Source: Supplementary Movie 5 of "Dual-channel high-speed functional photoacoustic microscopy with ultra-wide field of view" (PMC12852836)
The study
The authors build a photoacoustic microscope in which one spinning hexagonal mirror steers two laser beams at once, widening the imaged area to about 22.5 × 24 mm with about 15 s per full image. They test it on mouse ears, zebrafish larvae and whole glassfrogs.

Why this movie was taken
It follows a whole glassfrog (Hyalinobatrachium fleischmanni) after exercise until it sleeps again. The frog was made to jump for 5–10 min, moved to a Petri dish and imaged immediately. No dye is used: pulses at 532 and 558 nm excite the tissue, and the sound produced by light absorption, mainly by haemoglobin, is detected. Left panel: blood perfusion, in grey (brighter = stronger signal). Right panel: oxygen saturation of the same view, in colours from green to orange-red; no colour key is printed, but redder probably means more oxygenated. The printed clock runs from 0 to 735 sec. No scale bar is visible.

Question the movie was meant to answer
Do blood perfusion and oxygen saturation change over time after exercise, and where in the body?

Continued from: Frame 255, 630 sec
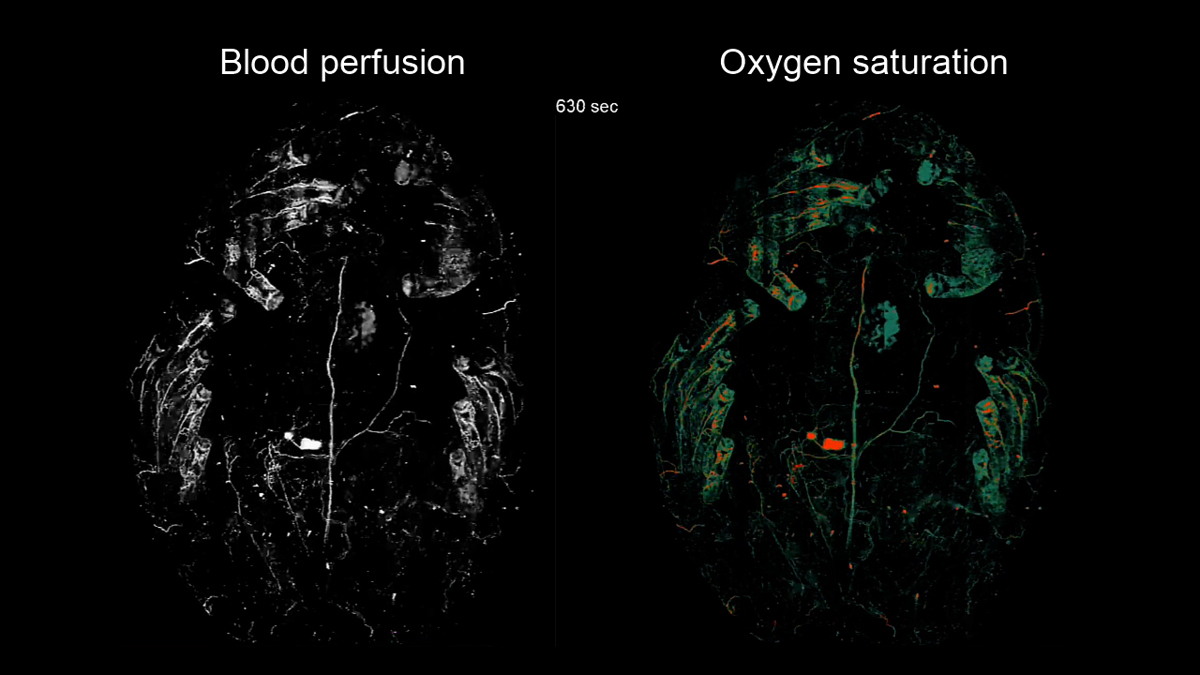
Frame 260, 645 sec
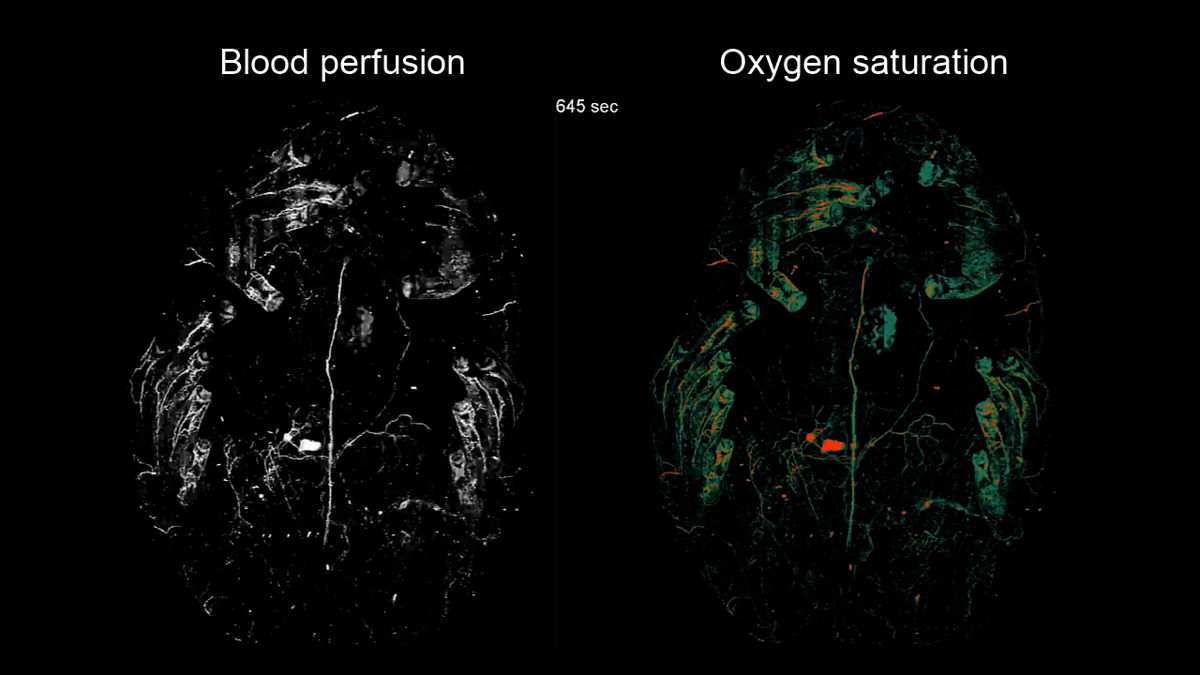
The glassfrog stays red-cell-depleted, but the remaining blood is spread differently among its belly vessels instead of draining evenly. The long vessel that reappeared at 630 sec breaks into a faint beaded thread, while the looped side branch sharing its root near the branch point stays filled and shows more fine twigs. Small vessels around the very bright spots also become visible. Changing small-artery tone could divert a reduced supply between branches, and gaps between sparse red cells could make a thread look beaded. Some of the difference probably comes from the alternation between scans: a curved band beside one hindlimb, also present at 615 sec, is back.

The midline vessel remains thin and reads more oxygenated headward than tailward, so the oxygen loss suggested at 630 sec doesn't clearly progress. The head and feet hold at about half of their resting signal, so the loss has largely levelled off there. The presumed liver patch is about as strong as in the matching scan at 615 sec. That doesn't exclude storage, but it adds no evidence that more red cells are collecting there.

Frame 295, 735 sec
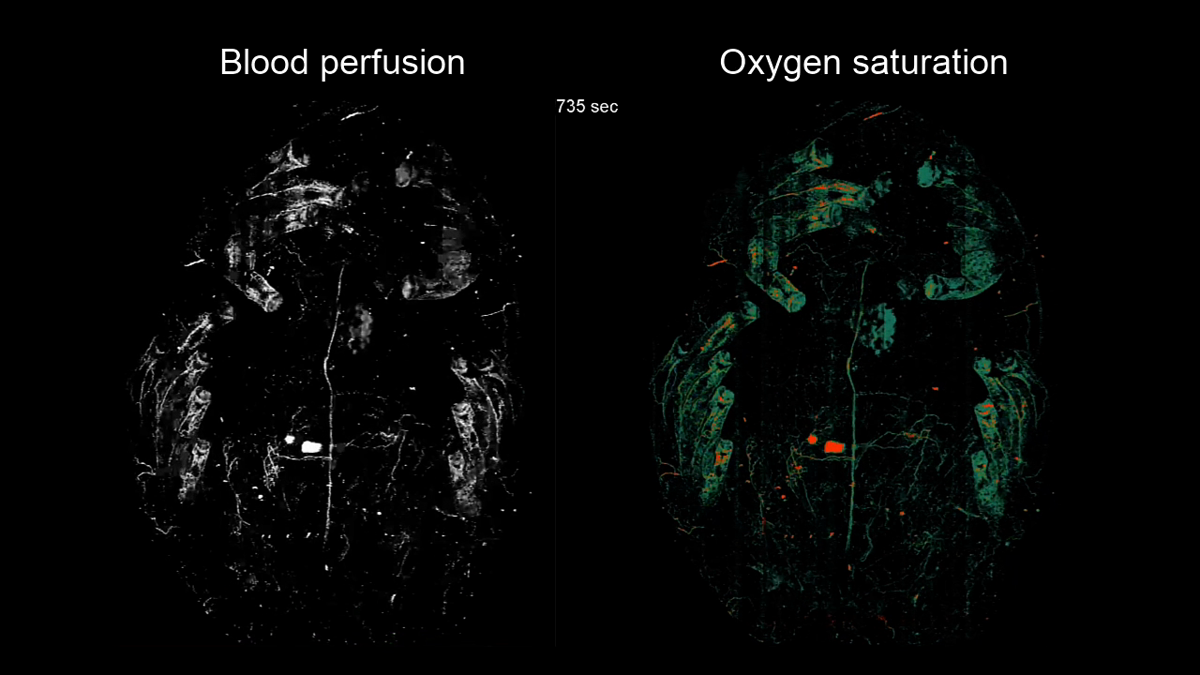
The glassfrog ends the recording still depleted of circulating red cells: the midline vessel is at about a fifth of its resting signal, and the long trunk vessels at a tenth or less.

The depletion was briefly interrupted. From 675 to 705 sec the fine plexus tailward of the branch point and the hindlimbs refilled, the plexus roughly doubling to about a third of its resting signal, before fading again by 720 sec. Because the refilling lasted three successive scans, it is not the scan-to-scan alternation. A short reopening of small arteries or a brief arousal could cause it, and a movement that brought this region into focus remains possible. The long trunk vessels headward of the branch point did not refill; the long beaded one is gone by 705 sec.

The midline vessel is thinner, and its headward stretch, which read well oxygenated at 645 sec, now reads mostly poorly oxygenated. Some forelimb and head vessels still read oxygen-rich, arguing against a uniform shift. Slower flow or less oxygen-rich skin blood could explain this, though the thinner vessel gives a less certain reading.

The presumed liver patch stays distinct but barely changes. Settling toward sleep probably withdrew red cells, but the movie shows their loss from vessels better than their destination.

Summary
The glassfrog's heart circulates haemoglobin-filled red cells through trunk, limbs and skin, while lungs and skin can load oxygen. In other work, sleeping glassfrogs store most red cells in the liver and release them when active. After jumping, this frog kept its vessels well filled and probably well oxygenated for over seven minutes. Between about 300 and 450 sec the limbs and head even gained signal, by 10-25%, while the midline vessel stayed level. The fine belly plexus and the forelimb digits brightened and dimmed in opposite ways at every scan, with the whole body displaced each time; this comes from the alternating scans and is not breathing or blood shifting.

From about 465 sec the midline vessel and tailward belly began a slow fall. Between 555 and 615 sec the loss became steep and body-wide, then slowed from about 630 sec. The tailward plexus and hindlimbs partly refilled from 675 to 705 sec, but the long trunk vessels never recovered. A patch beside the upper midline vessel grew to about two and a half to three times its resting signal by 615-630 sec and then held; it may be liver.

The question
Perfusion signal changes clearly over time and by region. At the end the midline vessel keeps about a fifth of its resting signal, the belly plexus a fifth, the long trunk vessels a tenth or less, the head and feet 30-50%, and the forelimbs over half.

Oxygen saturation probably falls too, most credibly in the midline vessel, which starts to read lower at 585 sec and is mostly low by 660-735 sec. Vessels of equal signal strength also read lower after the fall, so weak signal is not the whole explanation. This movie prints no colour key, but the companion movie of a glassfrog under blue light has one that runs upward to red, and it labels the same midline vessel the main vein. There the reverse change takes about 90 sec: vessels refill and the main vein's plotted saturation rises from about 65-70% to 80-90%. That supports a sleep-like end state here. One frog, no independent sign of sleep and no identified liver leave the cause and the red cells' destination unproven.

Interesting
First, the withdrawal has two phases: a slow fall from about 465 sec in the midline vessel and tailward belly, then a steep body-wide fall over about a minute. This could mean a gradual drop in hindlimb and pelvic return precedes a nervous or hormonal trigger. I am fairly sure of the timing, less of the cause. Repeat with more frogs, recording heart rate, breathing and eye closure, and block adrenergic receptors.

Second, regions empty in order. Long trunk vessels, plexus and hindlimbs lose about half by 585 sec, the midline vessel by 600 sec, head and feet by about 600-615 sec, and the forelimbs never lose half. Red cells may be held in small peripheral vessels, but pigment or display scaling could also contribute. Confidence is moderate for the order, low for the cause. Track individual red cells in the toes and acquire depth-resolved spectra with fixed scaling.

Third, the midline vessel loses oxygen unevenly: its middle and tailward parts read low by 615-630 sec, its headward part only by about 660-675 sec. If it is the ventral abdominal vein, oxygen-richer skin blood may keep joining it headward until that supply also fails. Confidence is low to moderate. Measure flow direction and speed while changing oxygen at the skin alone.

